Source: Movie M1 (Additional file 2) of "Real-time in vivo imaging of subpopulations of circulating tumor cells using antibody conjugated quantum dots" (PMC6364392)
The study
The authors grow tumours of human pancreatic cancer cells (BxPC3 expressing a fluorescent protein) in the earlobes of nude mice and image blood vessels near the tumour in the living, anaesthetised animal by multiphoton microscopy, to study tumour cells in the circulation.

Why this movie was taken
It is part of the work on tumour cells carrying the surface marker CD24. Quantum dots (Qdot 525, green) coupled to anti-CD24 antibody were injected into the tail vein; imaging began at least 5 min later. Red is most likely Evans blue, which marks the blood vessel; the tumour cells in this experiment are given as BxPC3-RFP, so they could also add red signal. Single panel. The printed clock runs from 1.776 to 3.354 s, about 0.07 s per frame if the frames are evenly spaced. Scale bar 100 µm. Tumour age is not stated.

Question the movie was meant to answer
Can CD24-labelled cells be detected in a blood vessel of a living mouse, and if so, where are they and what do they do over this time?

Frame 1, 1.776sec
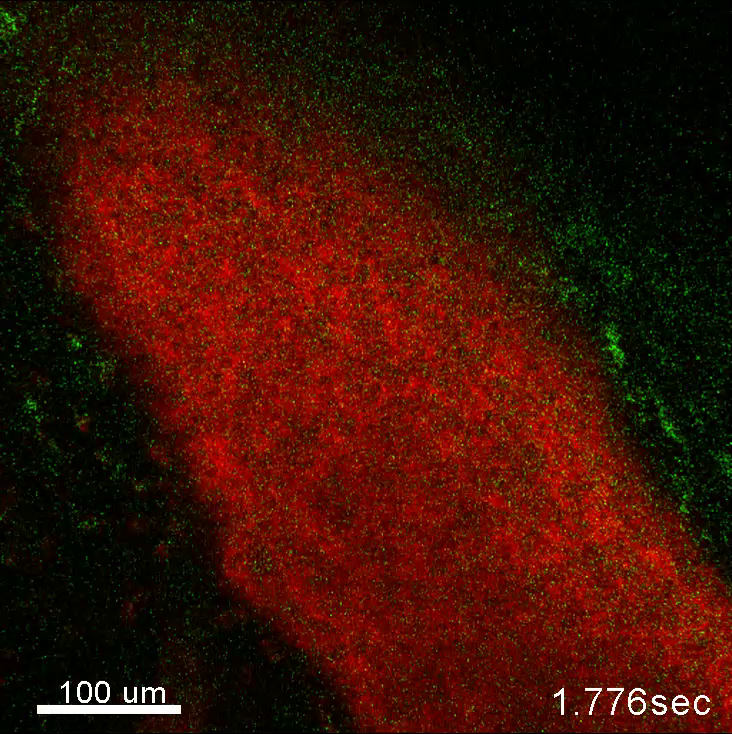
A blood vessel in the mouse earlobe, near a human pancreatic tumour, carries plasma that is probably marked by Evans blue, a dye that binds albumin and so fills the lumen. Tumour cells that enter such a vessel are swept along unless they stick to the endothelium or lodge. CD24 is a GPI-anchored, heavily glycosylated surface protein that in other work binds P-selectin, so it could help a cell tether to the wall. The injected anti-CD24 quantum dots should gather on cells bearing it, and the movie asks whether such cells pass or stay.

At this moment the lumen is filled and about 250 µm across, very wide for an ear vessel, so this is probably a vein or a dilated tumour-associated vessel. Its mottled plasma signal may partly reflect red cells excluding dye, but detector noise contributes, and one frame cannot show flow. Quantum-dot-channel signal is only scattered specks in the lumen, with no compact body of 10–20 µm that I would call a labelled cell; the specks could be unbound conjugate or noise. The brighter patches lie outside the vessel, along its border, and could be tissue autofluorescence, collagen signal or conjugate held in the tissue. No CD24-labelled circulating cell is identifiable yet.

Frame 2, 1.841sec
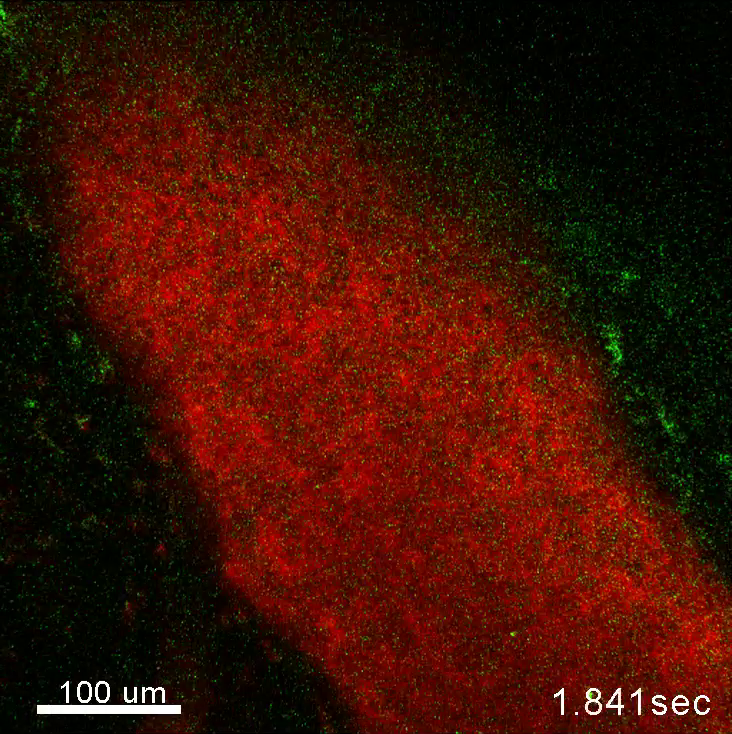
Blood is moving through the vessel. In only 65 ms the fine pattern of dyed plasma has shifted along it by about 50–60 µm in the core, or 0.8–0.9 mm/s, and by only about 30 µm near either wall, as expected if drag at the endothelium slows the outer layers. The flow runs toward the end where the dyed lumen fades. The vessel borders and the main bright patches outside them keep their positions, which favours signal fixed in the tissue over circulating cells.

In the lumen, well away from either wall, one compact quantum-dot-channel spot is now present where none was before, and a second, partly hidden by the clock, lies about 70 µm upstream of it. Each is only about 5 µm across, small for a whole BxPC3 cell. They could be labelled cells cut by the optical plane or caught briefly by the scan, but also cell fragments or clumped conjugate. They are the first candidates for CD24-labelled material in the blood; one appearance cannot show whether they are flowing or stuck.

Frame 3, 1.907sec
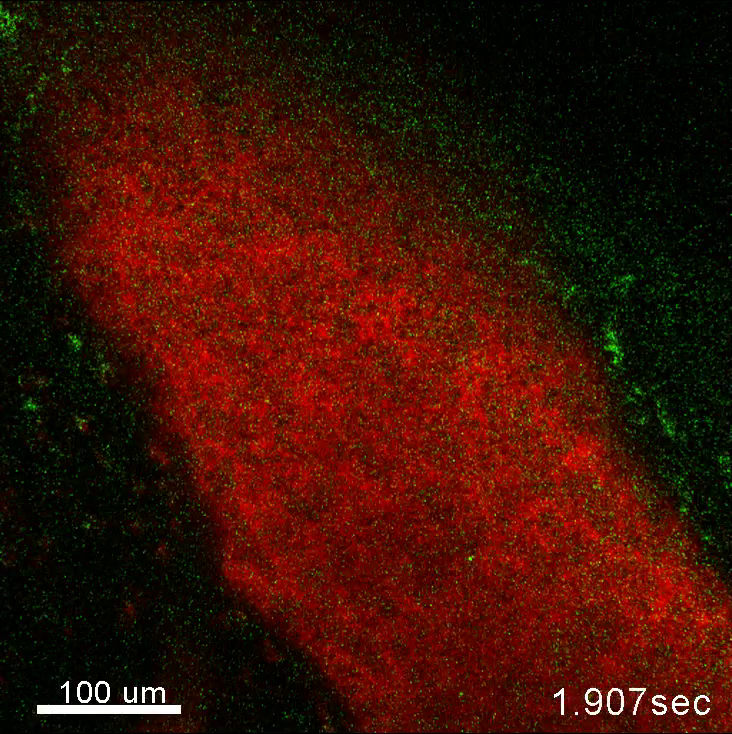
The blood is probably carrying the CD24 candidates along. Neither quantum-dot-channel spot from 65 ms ago is still in place, so neither was firmly stuck to the endothelium or lodged. One compact spot is now in the lumen, well away from both walls. If it is the first candidate, it has moved about 60 µm nearly parallel to the vessel wall, away from where the second had been, at roughly 0.9 mm/s. The dyed plasma pattern in the vessel core shifts in the same direction by the same 60 µm or so, which supports that reading. The spot is unlikely to be the second candidate, which would have had to travel at about twice the speed of the surrounding plasma. A different particle crossing the optical plane remains possible. The second has no clear counterpart downstream, so it may have left the focal plane or been too faint to see.

The spot is still only a few micrometres across, so a fragment or clumped conjugate remains as possible as a labelled tumour cell. The patches beside the vessel persist, further supporting fixed tissue signal.

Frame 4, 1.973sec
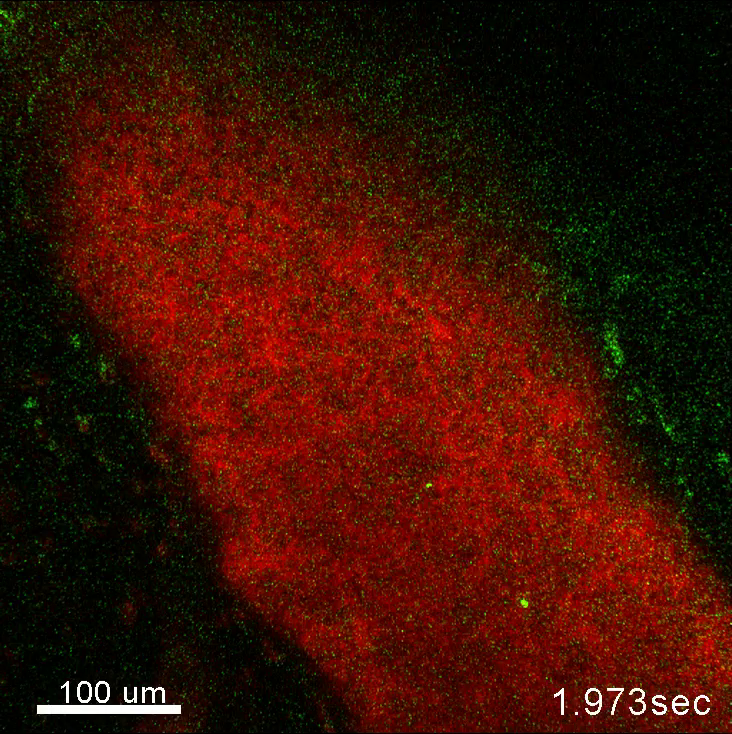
The blood is carrying a small CD24 candidate steadily along the vessel. One quantum-dot-channel spot now lies about 58 µm beyond the previous one, nearly parallel to the wall. This step matches the last in size and direction, at about 0.9 mm/s, close to the speed of the dyed plasma in the core. Two matching steps make a single drifting particle considerably more likely than unrelated flashes, and support free transport in the stream over rolling, which in other vessels is much slower and occurs along the endothelium.

A second, brighter spot has appeared about 105 µm upstream, also away from both walls. It lies about 79 µm directly downstream of the candidate that was partly hidden by the clock at 1.841 s, so it could be that particle, moving at about 0.6 mm/s. Only faint, noise-like signal lay midway at 1.907 s, so it would have had to leave the optical plane briefly; a new arrival from above or below is also possible. It is about 6 µm across, still smaller than a typical whole BxPC3 cell; a cell grazed by the plane, a fragment or clumped conjugate all remain possible.

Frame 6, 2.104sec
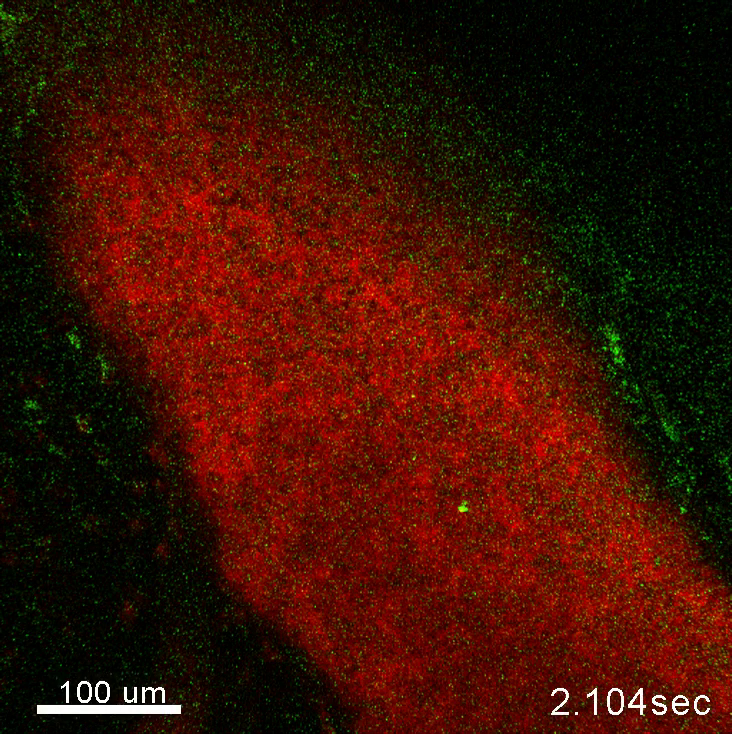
The stream is also carrying the brighter CD24 candidate along the vessel, in the same direction as the first. Its likely counterpart now lies about 80 µm further on, almost exactly parallel to the wall and still well inside the lumen. That fits free suspension in plasma, with no sign of tethering to the endothelium. The recorded image repeats once at 2.038 s, but the dyed plasma pattern has also shifted by nearly twice its usual step, so the gap probably represents the full 131 ms. That gives the particle about 0.6 mm/s, slower than the first candidate's 0.9 mm/s, while the plasma itself shows no clear slowing.

The first candidate has no convincing counterpart; only faint specks lie downstream, so it may have drifted out of the optical plane. The visible particle is now about 7–8 µm across and irregular. More of a labelled cell entering the plane could explain this, but a small cell, fragment or conjugate clump could too, and CD24 labelling alone does not prove tumour origin.

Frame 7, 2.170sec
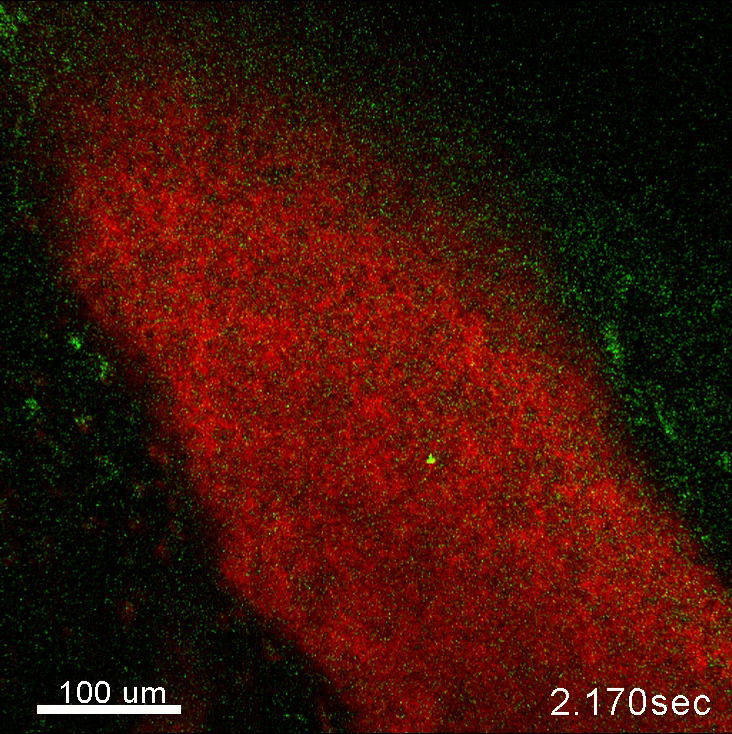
The blood is still carrying the brighter CD24 candidate as a freely suspended particle. It has moved about 40 µm in 66 ms, parallel to the wall and well away from it, at roughly 0.6 mm/s, the same pace as its previous step spread over the full 131 ms. The particle has not visibly slowed or stopped, as it might if it were tethering to the endothelium.

It travels more slowly than the first candidate's 0.9 mm/s, although both rode near midstream. A general slowing of the blood does not explain this, because the dyed plasma pattern around it still shifts by about 55 µm, much as it did when the first candidate passed. In laminar flow, a particle closer to the vessel's roof or floor would travel more slowly, so the two probably rode at different depths.

It remains 7–8 µm across and irregular, with persistent quantum-dot signal. That argues strongly against noise, but a small or partly sectioned cell, a fragment or a conjugate clump all still fit.

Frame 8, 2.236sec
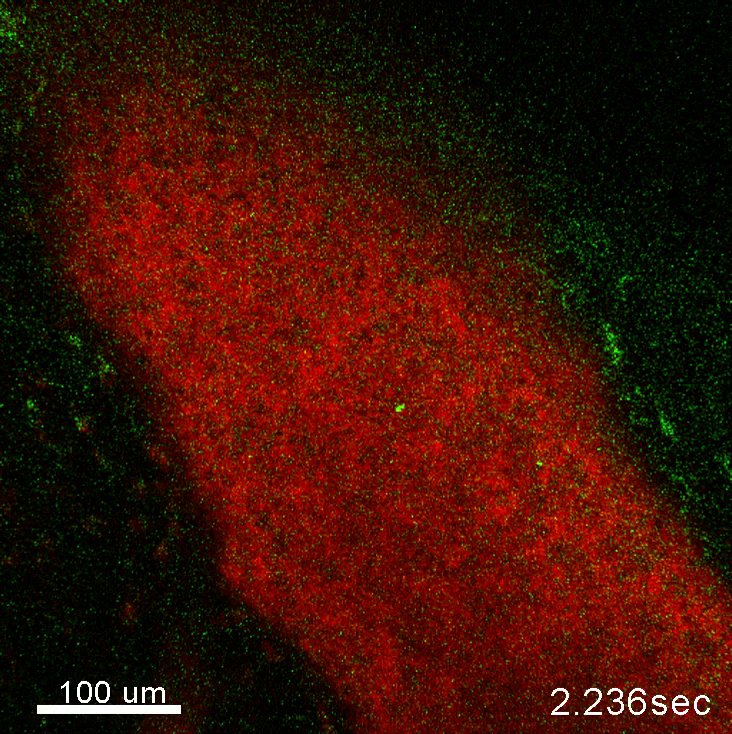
The blood is still carrying the brighter CD24 candidate at a steady pace. It has advanced another 42 µm or so in 66 ms, parallel to the wall and far from it, at about 0.6 mm/s, the same as its last step. A brighter streak of dyed plasma nearer one wall seems to have shifted by a similar amount in the same direction, which suggests that the particle simply rides with the surrounding blood. Steady travel in midstream gives no sign of tethering to the endothelium.

The particle's outline has changed from compact to slightly elongated. It may be tumbling, or showing a different slice to the optical plane, but scan noise at this size could do the same. It is still only about 6–8 µm across, so its identity as a whole tumour cell remains open.

A fainter quantum-dot spot of 3–4 µm has appeared in the lumen nearer that wall; a single sighting cannot separate a particle from noise.

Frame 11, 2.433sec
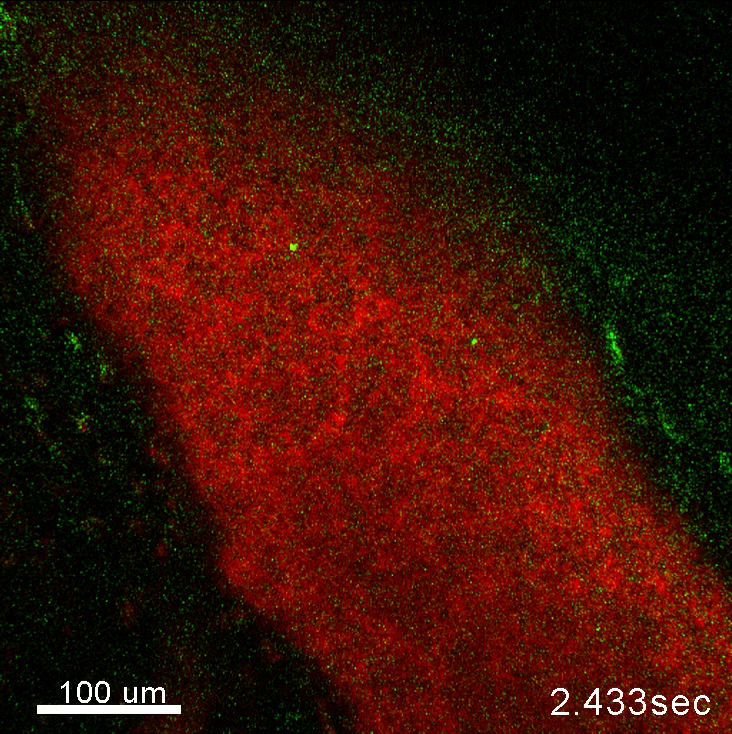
The blood is now carrying two CD24 candidates at once, each at its own speed. The brighter one has travelled about 130 µm in 197 ms, parallel to the wall, averaging nearly 0.7 mm/s. The fainter spot, which I could not separate from noise, has followed along the same direction by about 95 µm, or 0.5 mm/s, so it is a real particle.

The slower one lies nearer the wall. This is what laminar flow predicts, since drag at the endothelium slows the outer layers, although depth differences could contribute. Both particles covered roughly twice the distance in the last 66 ms as in the 131 ms before, but a repeated image makes uneven frame timing likelier than a flow pulse.

Neither shows sticking or rolling. The brighter particle is compact again, fitting tumbling or scan noise. At about 6 µm and 4 µm, both could be partly sectioned cells, fragments or conjugate clumps.

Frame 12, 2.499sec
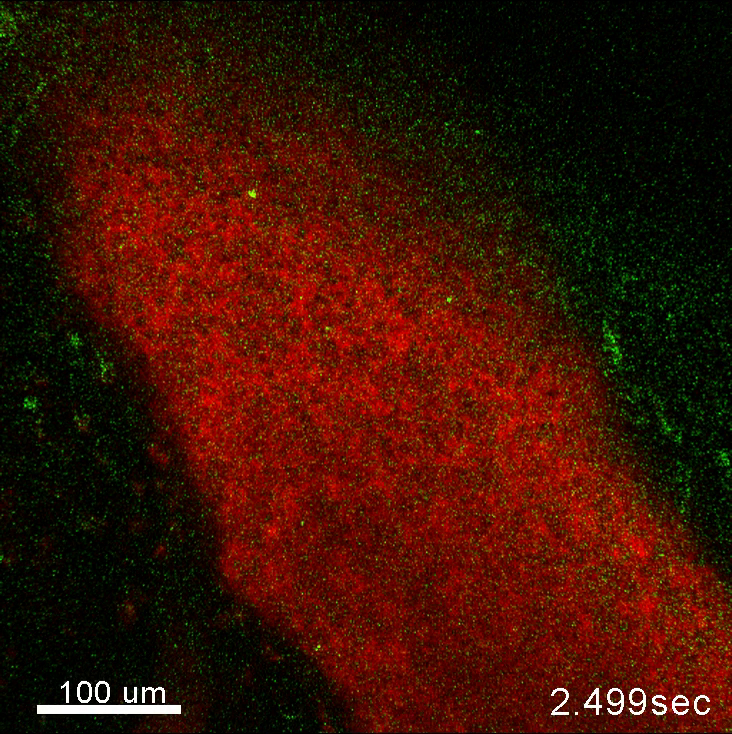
The blood keeps both CD24 candidates moving freely, and the speed difference between them persists. The brighter one has advanced about 47 µm in 66 ms (0.7 mm/s) and the fainter one, nearer the wall, about 34 µm (0.5 mm/s), so the gap between them has widened from roughly 142 to 156 µm. Both speeds match their averages over the preceding 197 ms. This supports steady laminar shear, with uneven frame timing rather than a flow pulse behind the earlier apparent jump.

Neither candidate turns sharply toward the endothelium or slows, so there is still no sign of tethering. The brighter particle remains about 6 µm across and the fainter one about 4 µm, leaving the choice between partly sectioned cells, fragments and conjugate clumps unsettled.

A tiny quantum-dot spot now sits at the opposite vessel border. It could be material slowed or held at the wall, but a single sighting could equally be noise.

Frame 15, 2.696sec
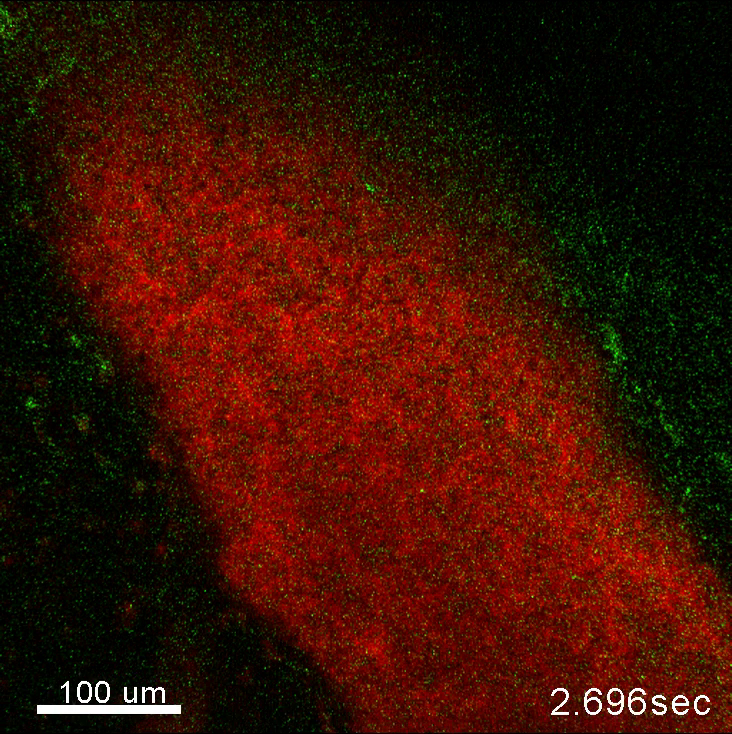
The blood has carried the brighter CD24 candidate on for about another 46 µm and then apparently out of view, while the slower one keeps travelling. The brighter particle was still visible at 2.630 s near the downstream end of the filled lumen, but nothing matches it now. It probably left the optical plane there, where the dyed plasma fades as if the vessel slopes away, so its loss is not evidence of lodging.

The slower particle has moved about 94 µm in 197 ms, again near 0.5 mm/s, and now lies close to the diffuse vessel border. Its steady average speed gives no sign of capture by the endothelium. It looks slightly elongated, perhaps from tumbling or motion during the scan, but is still small for a whole tumour cell.

The tiny spot at the opposite border has gone, so it was not firmly held there. A new midstream speck, about 3 µm across, could be a particle or noise.

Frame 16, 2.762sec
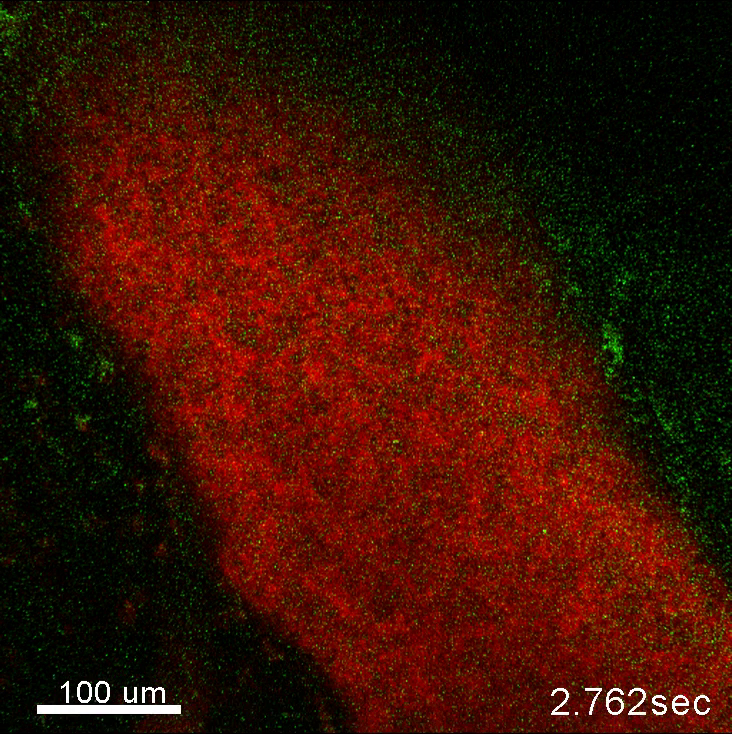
The blood is probably carrying another small CD24 candidate along midstream. The speck I could not separate from noise has a likely counterpart about 39 µm further on after 66 ms, nearly parallel to the wall. That is about 0.6 mm/s, so a suspended particle now looks likelier than noise, although one step is not proof. The dyed plasma also shifts by only about 40 µm averaged across the lumen, against about 50 µm in most earlier single steps, so the blood itself may have slowed a little.

The slower particle, last seen near the diffuse border, has no convincing counterpart downstream. It is no longer where it was, so the endothelium did not hold it there; it probably left the optical plane where the dyed lumen fades.

A compact spot, about 3 µm across, now stands out upstream inside the lumen. A faint, slightly elongated signal lay about 38 µm further upstream, on the same line of flow, 66 ms ago, so it is probably another particle on the move rather than noise. Both remaining spots are far smaller than a whole BxPC3 cell, so fragments or conjugate clumps remain plausible.

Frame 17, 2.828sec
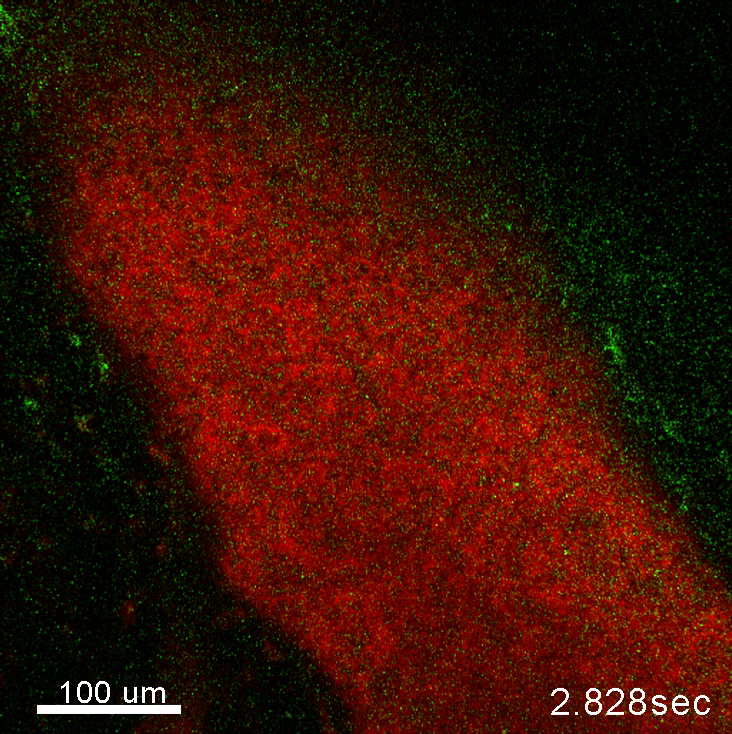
The blood is now carrying two small CD24 candidates together. The midstream one has advanced another 37 µm or so in 66 ms, parallel to the wall, though its signal is faint. The compact one upstream has moved 38 µm further on in the same direction, repeating its previous step. Both travel at just under 0.6 mm/s and each now has two matching steps, so noise is unlikely for either.

The two ride about 50 µm apart across the stream, yet the distance between them hardly changes, unlike the earlier pair. The dyed plasma does not show a flat velocity profile: its pattern shifts about 45–50 µm around midstream but only about 25–35 µm near the walls. The midstream candidate is therefore slower than the plasma seen around it, probably because it rides at a slower depth, and its match with its companion may be coincidence.

Neither slows or turns toward the endothelium. At about 2–3 µm across, fragments or conjugate clumps seem likelier than whole tumour cells, though grazed cells remain possible. Another tiny spot upstream is a single sighting.

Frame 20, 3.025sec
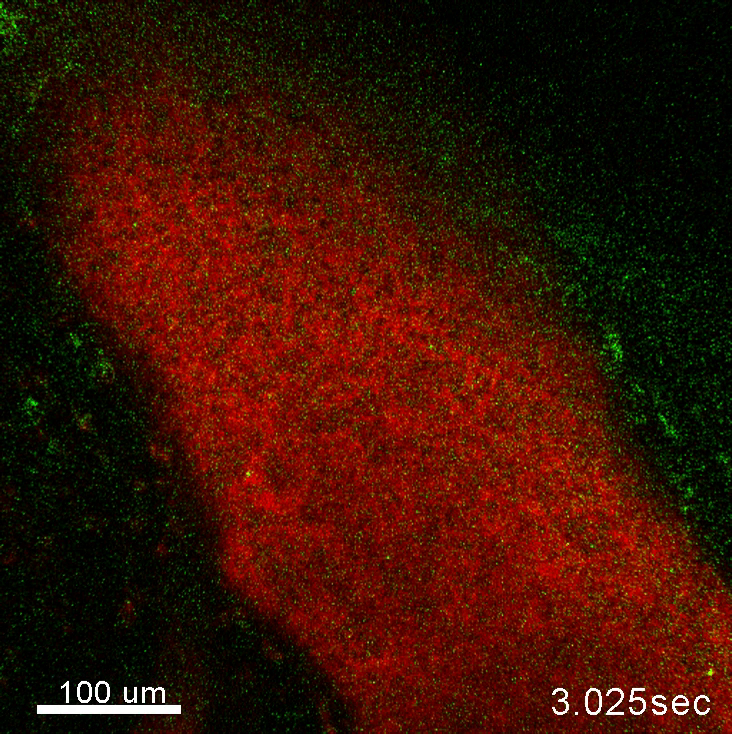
The blood is still carrying small CD24 candidates along the vessel, though the stream itself has slackened slightly. Dyed plasma now shifts about 40 µm per single step averaged across the lumen, against about 50 µm before 2.6 s. The compact candidate has a likely, fainter counterpart about 113 µm downstream after 197 ms, an average of nearly 0.6 mm/s along the same path, so it keeps its earlier pace. Most of that distance falls in the last 66 ms, but the recorded image repeats once at 2.893 s, so uneven timing again explains this better than a flow pulse.

Its midstream companion kept a similar pace at 2.959 s but has no convincing counterpart now. Nothing remains where it was last seen, so it did not stick there; it probably left the optical plane.

Two new compact spots, each roughly 5 µm across, have appeared: one upstream, the other about 35 µm inside the lateral wall. The latter is where slower flow would favour contact with the endothelium, but a single sighting cannot show whether it drifts or adheres.

